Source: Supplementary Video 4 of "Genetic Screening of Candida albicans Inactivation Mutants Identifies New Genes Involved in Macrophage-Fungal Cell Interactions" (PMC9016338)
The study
The authors screen conditional mutants of the fungus Candida albicans for how they interact with cultured macrophages, then delete selected genes and film the deletion strains with macrophages by live imaging.

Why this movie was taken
It is a direct comparison of two strains in the same well. RAW 264.7 mouse macrophages (unlabelled, seen in transmitted light) are incubated with wild-type C. albicans (CAI4 tagged with RFP, red) and a deletion mutant tagged with GFP (green, looks yellow-green here). The mutant should be opy1, lacking the likely counterpart of baker's yeast OPY1; the caption heading says OPY1, but its shared text also names kre1, so this is not fully certain. The colours mark the fungal strain; they do not report engulfment. Single merged view, 40X, 37 °C, 5% CO2. The movie covers 4 h in 49 frames, so about 5 min per frame (the interval given for the screen). No clock or scale bar in the frames.

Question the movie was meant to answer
Do macrophages take up the mutant and wild-type cells differently, and does this change over time?

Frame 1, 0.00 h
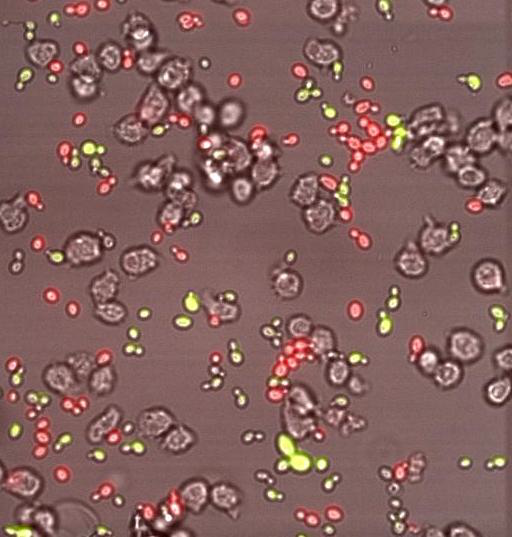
RAW 264.7 macrophages are sharing a well with two strains of Candida albicans, and the contest is at its earliest stage, contact. Macrophages generally recognise fungal wall sugars, for example β-glucan through Dectin-1 and mannans through lectins, then push actin-driven membrane around the yeast and seal it in a phagosome. C. albicans can resist by switching at 37 °C from budding yeast to hyphae, which can outgrow or rupture the phagocyte. The mutant is probably opy1; yeast Opy1 binds the membrane lipid PI(4,5)P2 and modulates its synthesis, so its loss could plausibly alter the fungal surface or growth. Mixing it with wild type gives both strains the same macrophages.

Both strains are still yeast, many carrying buds, with no clear hyphae. Most RFP wild-type and GFP mutant cells lie free between the macrophages, several wild-type cells in clusters. Others of both strains touch macrophage edges, as in the close-up, but contact is not uptake. A few macrophages show RFP overlapping their bodies, possibly early engulfment, though a yeast lying above or below would look similar. Many macrophages are rounded, some with ruffled margins. GFP varies widely and some yeasts are almost unlabelled, probably weak expressers, so strain counts need caution.

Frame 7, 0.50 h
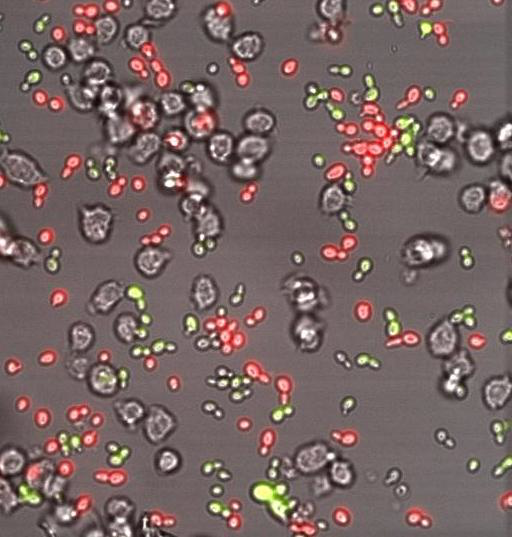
Macrophages have begun taking up fungus, but they are still mainly searching. They crawl, change shape and regroup within minutes, while most free yeasts barely move. Some uptake probably began before filming: one lower-left macrophage carried RFP within its outline at 0 h and has kept it since. In the upper-left group another has carried RFP since about 0.17 h as its shape and neighbours changed. That co-movement makes internalised wild type more likely than a yeast lying above or below. A second macrophage nearby now shows similar RFP.

The mutant is eaten just as early. Toward the lower left, a macrophage touching GFP yeast at 0.33 h had GFP inside its outline by 0.42 h and still holds it, an engulfment completed within about 5 min. Too few macrophages are loaded to say which strain is preferred.

Outside, both strains keep budding. Some cells of each now carry longer, narrower buds, possibly the first step toward hyphae, while many buds of both remain short and round. The large wild-type cluster beside the right-hand macrophages remains uneaten, perhaps because clumped yeast is harder to enclose. The background haze has fallen, so fading RFP over macrophages should not be read as fungal killing.

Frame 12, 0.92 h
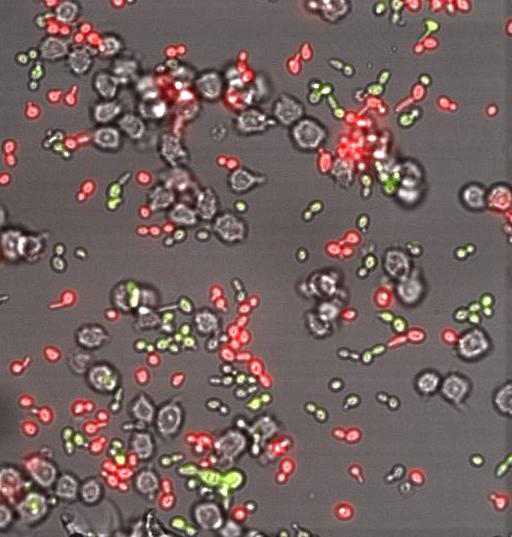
Macrophages have moved from searching to handling the fungus. The large wild-type cluster that was uneaten at 0.50 h is now under attack: macrophages reached it from its right flank and from below, and from about 0.67 h its cells were gathered into a tight, partly out-of-focus pile. Neighbouring mutant cells were displaced with the macrophages. Traction by phagocytes probably explains this, as distant free yeasts hardly moved, but most of the clump is not clearly enclosed.

Uptake of both strains is better supported. RFP stays with the macrophage at the right edge, and GFP with the lower-left one, throughout. In the left-centre, a macrophage that was touching a bright mutant yeast now has GFP within its outline, probably a fresh engulfment. No preference is evident.

Free fungus is filamenting: several wild-type cells carry narrow, germ-tube-like projections, and some mutants do too, one of them many times longer than its width. The mutant is therefore not blocked in early elongation.

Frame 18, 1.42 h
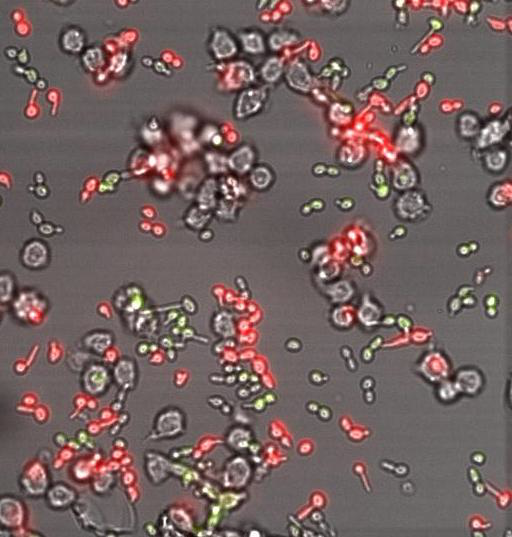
Macrophages have moved into rapid capture, and both strains are being eaten. At the right, a macrophage that had only touched a wild-type yeast had RFP inside its outline by about 1.08 h, then crawled away with it, which strongly supports engulfment. Nearby, macrophages reached a small free wild-type group between 1.08 and 1.17 h and drew it into a compact RFP-loaded mass. The large wild-type clump was instead pulled into a strand between macrophages, probably by actomyosin traction, and remains only partly enclosed.

The mutant was captured at the same pace. Beside that clump, a macrophage touching a small group of mutant yeasts at 1.00 h had GFP at its edge by 1.08 h and well inside its outline by 1.17 h, while the brightest member of the group stayed outside. GFP also persists in two left-hand macrophages. Another free mutant yeast was picked up by the upper macrophage group and carried along its edge without clear enclosure. Wild-type captures stand out more, but RFP is also the brighter, longer-lasting label, so this does not establish a preference.

The upper-left macrophages have gathered into a thick, out-of-focus pile, making uptake there unreadable. Free cells of both strains have longer germ tubes, though many mutants remain yeast-shaped.

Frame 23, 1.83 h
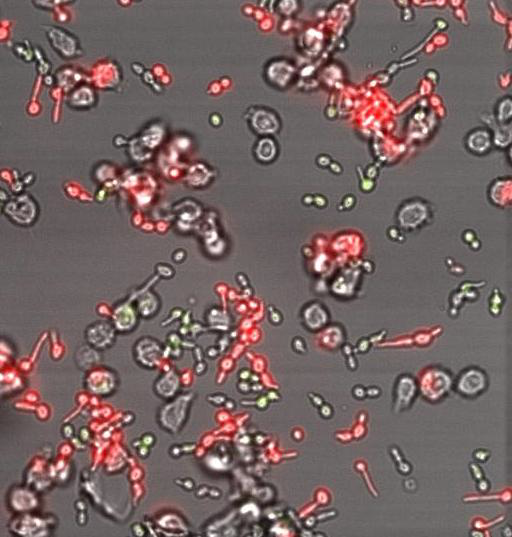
Macrophages are consolidating their catch, and single cells now take both strains. The lower-left macrophage already holding GFP touched a wild-type yeast at 1.42 h; by 1.67 h it carried RFP as well as GFP and kept both. This co-uptake argues against separate macrophage populations handling each strain. In the small upper-left group, RFP yeasts draped over macrophages became packed into one rounded cell by 1.50 h, probably completed engulfment.

The clearest single mutant capture also falls here. At the right, an apparently empty macrophage gripped a germ-tube-bearing mutant pair lying against a wild-type filament. At 1.58 h it was stretched over it, with GFP partly inside and one end protruding; by 1.67 h GFP lay within its outline and it had crawled off, leaving the wild-type filament behind. An elongating mutant can thus be engulfed within about 10 min, even when wild type lies within reach.

Binding can also fail. As the thick pile loosened and two macrophages crawled away, a mutant yeast and a wild-type pair at its edge were left free. The stretched wild-type clump collapsed into a compact mass between 1.75 and 1.83 h, probably by macrophage contraction, but full enclosure is unclear.

A left-hand macrophage holds a weakly labelled germ tube by one end, its mother cell still outside, and has swung it round. Bright GFP among the bottom macrophages disappeared as they piled out of focus, so killing cannot be inferred.

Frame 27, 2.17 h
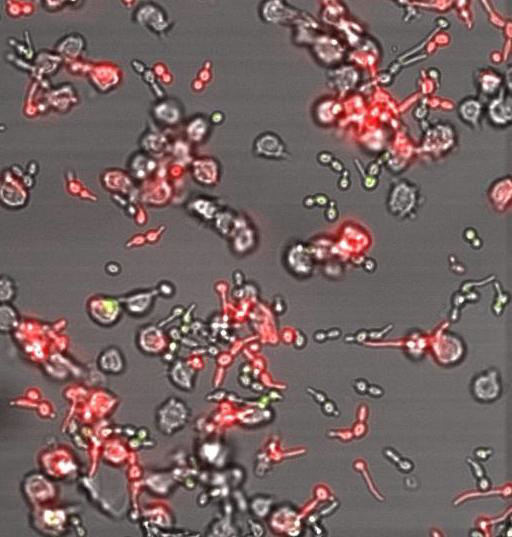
Macrophages are still eating after their first meal, and wild type accounts for most of the clear new captures. The left-centre macrophage already holding mutant GFP had a wild-type yeast on its edge; by 2.08 h RFP lay inside its outline beside the GFP, a second likely co-uptake. The macrophage below and to its right took in the wild-type yeast it was touching within about 5 min, while adjacent mutants stayed outside. That could reflect which cell was gripped first rather than strain preference.

The earlier double-loaded macrophage crawled into the wild-type filaments below it, so two meals had not stopped its foraging. Long hyphae are harder to enclose: at the right, an RFP-loaded macrophage reached a wild-type filament that still projects well beyond it. On the left, a neighbouring macrophage has stretched along the weakly labelled germ tube, so two cells probably share it.

Free mutants in the upper right, largely uncontacted, added buds and formed short chains, so escaping contact lets them multiply.

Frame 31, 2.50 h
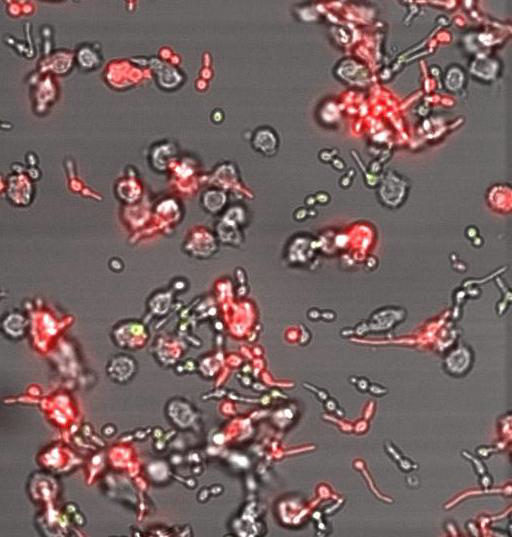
Macrophages are now extending the hunt to elongated prey, and both strains are being caught. In the left-centre, the macrophage beside a wild-type yeast carried RFP within its outline by 2.42 h, probably a fresh engulfment, while a mutant next to it stayed outside. Nearby, wild-type filaments drew together into a rounded, RFP-packed macrophage, consistent with pulling and folding by actomyosin, a process described in other work with this fungus (PMC8053999). Another group reached a free germ-tube-bearing wild-type pair, now pressed along a macrophage.

Mutants are being caught too. At the edge of the large upper-right wild-type mass, a small macrophage with no clear RFP took on GFP at its tip at 2.33 h and carries it within its outline at 2.42 and 2.50 h, probably mutant engulfment. Toward the upper left, a macrophage climbed a weakly labelled filament, probably mutant, leaving little of it exposed; this could be partial uptake or folding. One of the free mutants in the upper right has now been touched, and at the right a macrophage has stretched out to a mutant chain. This favours chance encounter over mutant avoidance, although wild-type captures are still easier to see.

Uncontacted wild-type filaments keep lengthening, making later enclosure harder.

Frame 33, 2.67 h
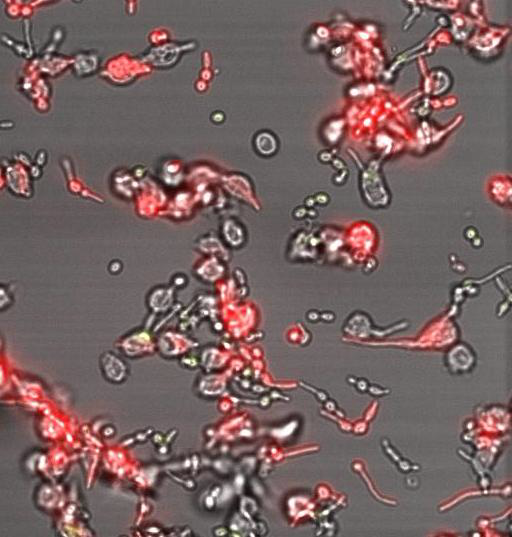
Macrophages are closing around mutant prey they had only touched, which weakens the idea that they avoid it. In the upper right, the macrophage contacting a GFP mutant climbed onto it by 2.58 h and now stretches along it with GFP inside its outline, although a filament still protrudes. This is probably partial engulfment. At the lower left, a cluster of mutant yeasts was drawn against a macrophage, and its GFP now overlaps the RFP-bearing body, possibly another co-uptake.

At the right, the macrophage beside the mutant chain slid to one end and rounded up, exposing a thin process behind it. This could be an unenclosed hypha or the macrophage's own tail.

Loaded macrophages still crawl and gather. A projecting wild-type filament has been folded into the central-left group, while heavily RFP-loaded cells at the left have merged into a chain, obscuring individual cells. An apparently empty macrophage has reached the mixed filaments near the centre, so naive phagocytes are still joining in. Long wild-type hyphae remain only partly covered.

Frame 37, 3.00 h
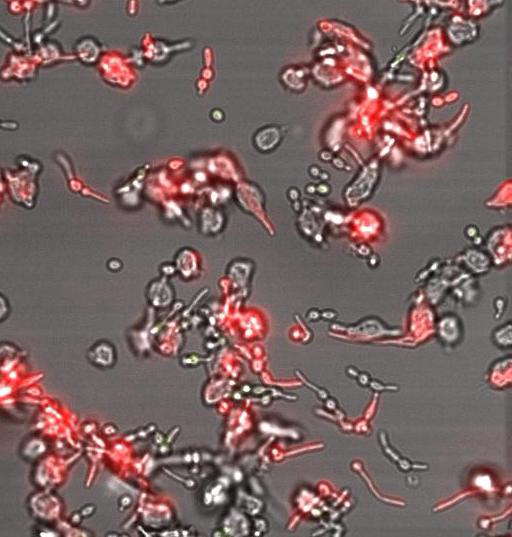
Macrophages are increasingly working together on prey too long for one cell, so capture now outpaces clear enclosure. At the right, several apparently RFP-free macrophages have gathered between 2.75 and 3.00 h over a weakly labelled, probably mutant filament, now largely covered. Just below, the macrophage that had rounded up has stretched again along the exposed process and a neighbouring wild-type filament, whose RFP-bearing end shifted with its macrophage. At the lower right, an RFP-loaded macrophage crawled onto another wild-type filament and rounded up, leaving much of it outside.

Coverage can also reverse: toward the upper left, the climbed filament is exposed again as its macrophage contracts, arguing against complete uptake. Wild-type filaments project from the loosening upper-right pile, perhaps uncovered rather than newly grown.

Mutant yeasts beside the central-right macrophage were rearranged but remain mostly outside. Free filaments of both strains, including weakly labelled ones, lengthened slightly, so enclosure keeps getting harder without revealing a clear strain preference.

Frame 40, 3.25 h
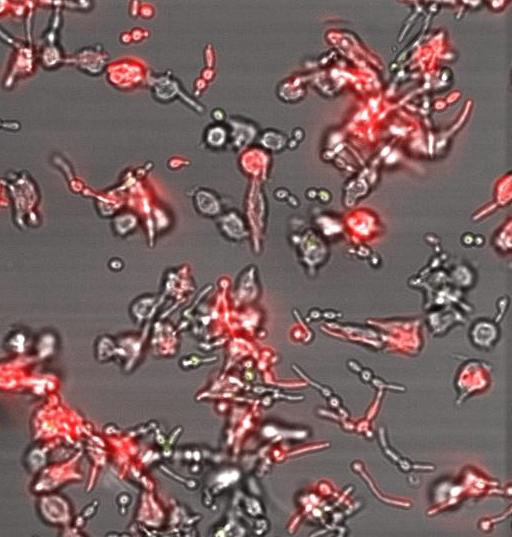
Macrophages are dispersing from a shared meal and redeploying, and loaded cells keep foraging. The central-left pile broke up within about 5 min, by 3.08 h. Two apparently empty macrophages crawled off, while a rounded RFP-loaded cell moved away joined to a spindle-shaped one stretched along a wild-type filament. Joint feeding is therefore temporary. A small wild-type cell at the pile's edge was left free, more evidence that contact can fail.

Mutants are being reached too. A long-isolated mutant yeast was touched between 3.17 and 3.25 h, and GFP yeasts from the lower-central chain were drawn among RFP-loaded macrophages by 3.17 h. GFP now also lies within the central-right macrophage, possibly engulfed earlier and only now in focus, since neighbouring mutant pairs remain outside.

Long prey still resists closure: at the right, the macrophages drew closer together along the wild-type filament, probably bending it, while the neighbouring group again exposes parts of its weakly labelled filament.

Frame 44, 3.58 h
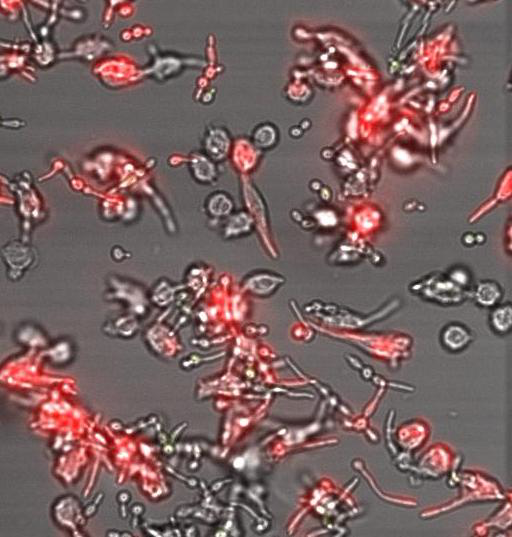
Macrophages are leaving shared prey for new targets, and already-loaded cells keep hunting. At the lower right, two RFP-bearing macrophages crawled in from different sides and by 3.58 h were pressing on a previously free, weakly labelled filament, probably mutant, now crumpled between them. In the centre-right, an apparently empty macrophage separated from its RFP-loaded partner and spread over the neighbouring mutant chain.

The group on the weakly labelled filament at the right compacted, then spread apart; one macrophage became elongated, with little filament protruding, so folding or enclosure may have succeeded. A faintly RFP-labelled pair at its edge was left free. The mutant yeast touched at 3.25 h also separated, ending beside a wild-type chain contacted by another macrophage, so binding remains reversible for both strains.

In the left-centre, macrophages shifted off a long filament, exposing more of it, while nearby a free yeast showed a new small projection, probably a bud or germ tube. Neither strain is consistently avoided.

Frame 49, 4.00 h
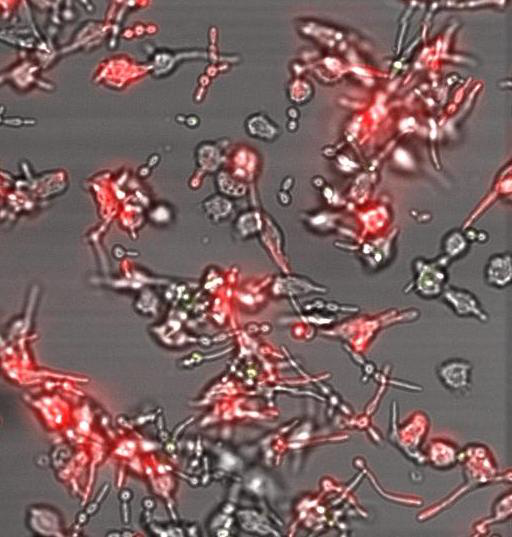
Macrophages are still reaching new prey at the end of the movie, and fungal shape appears to limit them as much as strain does. In the left-centre, macrophages drew in part of an exposed wild-type chain by 3.67 h. Beside them, a small germ-tube-bearing wild-type yeast, free until now, is held rather than eaten: an apparently empty macrophage gripped its germ tube at 3.58 h and wrapped along it by 3.92 h, yet at 4.00 h the mother cell still hangs outside. Its germ tube has probably been partly drawn in. In other work macrophages engulfed bound wild-type C. albicans in about 7 min on average, and hyphal cells more slowly, depending partly on which end was gripped first (PMC3305454). More than 20 min without closure fits a germ-tube-first grip.

Mutant uptake gains support: at the right, one macrophage from the group on the weakly labelled filament rounded up between 3.83 and 4.00 h with GFP within its outline and a short end still protruding, so enclosure there probably largely succeeded. Its neighbour has just touched a previously free mutant pair, still two cells.

Elongated prey still resists. In the centre-right, the macrophage spread over the mutant chain compacted and exposed it again, and long wild-type hyphae lie outside throughout. After 4 h both strains have been eaten and both have escaped; any difference in uptake rate would need counts across many fields.

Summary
RAW 264.7 macrophages and Candida compete over time: macrophages crawl, bind, pull and enclose fungus, while free fungus buds and elongates at 37 °C. At 0 h both strains were yeast and mostly uneaten, though one macrophage probably already held wild type. A mutant was engulfed by 0.42 h. By 0.9 h macrophages were pulling a wild-type clump together, and free cells of both strains were forming germ tubes. Clear captures of both strains followed at 1.1–1.7 h, and by 1.7–2.1 h single macrophages held both, so loading did not stop foraging. From about 2.5 h the prey were increasingly long filaments. Macrophages stretched along them, bent them, shared them and sometimes let go, probably because actin-driven membrane closes less easily around long targets; elsewhere, hyphae over 20 µm were engulfed more slowly (PMC3305454). Piles formed and broke up within minutes. At 4 h macrophages were still gripping new prey, many carried RFP, and long hyphae remained outside. No killing or macrophage lysis could be established.

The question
The movie answers this partly. Macrophages take up both strains throughout: RFP lay within one from 0 h, and GFP newly entered others at about 0.42, 0.8, 1.1, 1.6 and 2.4 h, with another likely by 4 h. Individual mutant captures took about 5–10 min, and one left an adjacent wild-type filament behind. Co-uptake by 1.7–2.1 h argues against separate handling. RFP-loaded macrophages dominate at 3.00 and 4.00 h, which could mean reduced mutant uptake. It could equally come from labelling: GFP fades while RFP brightens, hiding eaten mutants, and wild type began partly clumped, with slightly more labelled objects at 0 h (53 against 43). In the paper's companion movie of mutant with macrophages and no wild type, GFP is plainly inside several macrophages by 3–4 h. This movie therefore shows no reliable change in strain preference over time. Counts of engulfed cells with an outside-only stain, across wells, are needed.

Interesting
1. GFP dims even in free mutants: an uncontacted pair at the right lost about 60% of its GFP between 1.33 and 4 h. In the paper's control pairing GFP- and RFP-tagged wild type, bright GFP cells also lost roughly half, so dimming is not specific to the mutant. Falling expression, dilution by growth or bleaching could explain it; acidic phagosomes could add loss inside macrophages. I am confident of the dimming, not its cause. Swapping fluorophores would test it.

2. Filamentation varies within the mutant: some free cells formed long filaments while others stayed as yeast, including an uncontacted pair still two cells at 4 h. This could reflect uneven hyphal induction or a partial mutant defect. Confidence is moderate, as weak labelling blurs strain identity. Measure germ-tube length without macrophages, including a gene-restored strain.

3. Meals are uneven: some macrophages hold much fungus and keep hunting, while others look empty at 4 h. Feeding might promote capture, or position alone might decide. I am confident of the unevenness, apart from hidden weak GFP. Track each macrophage's contacts and captures against a random-encounter model.

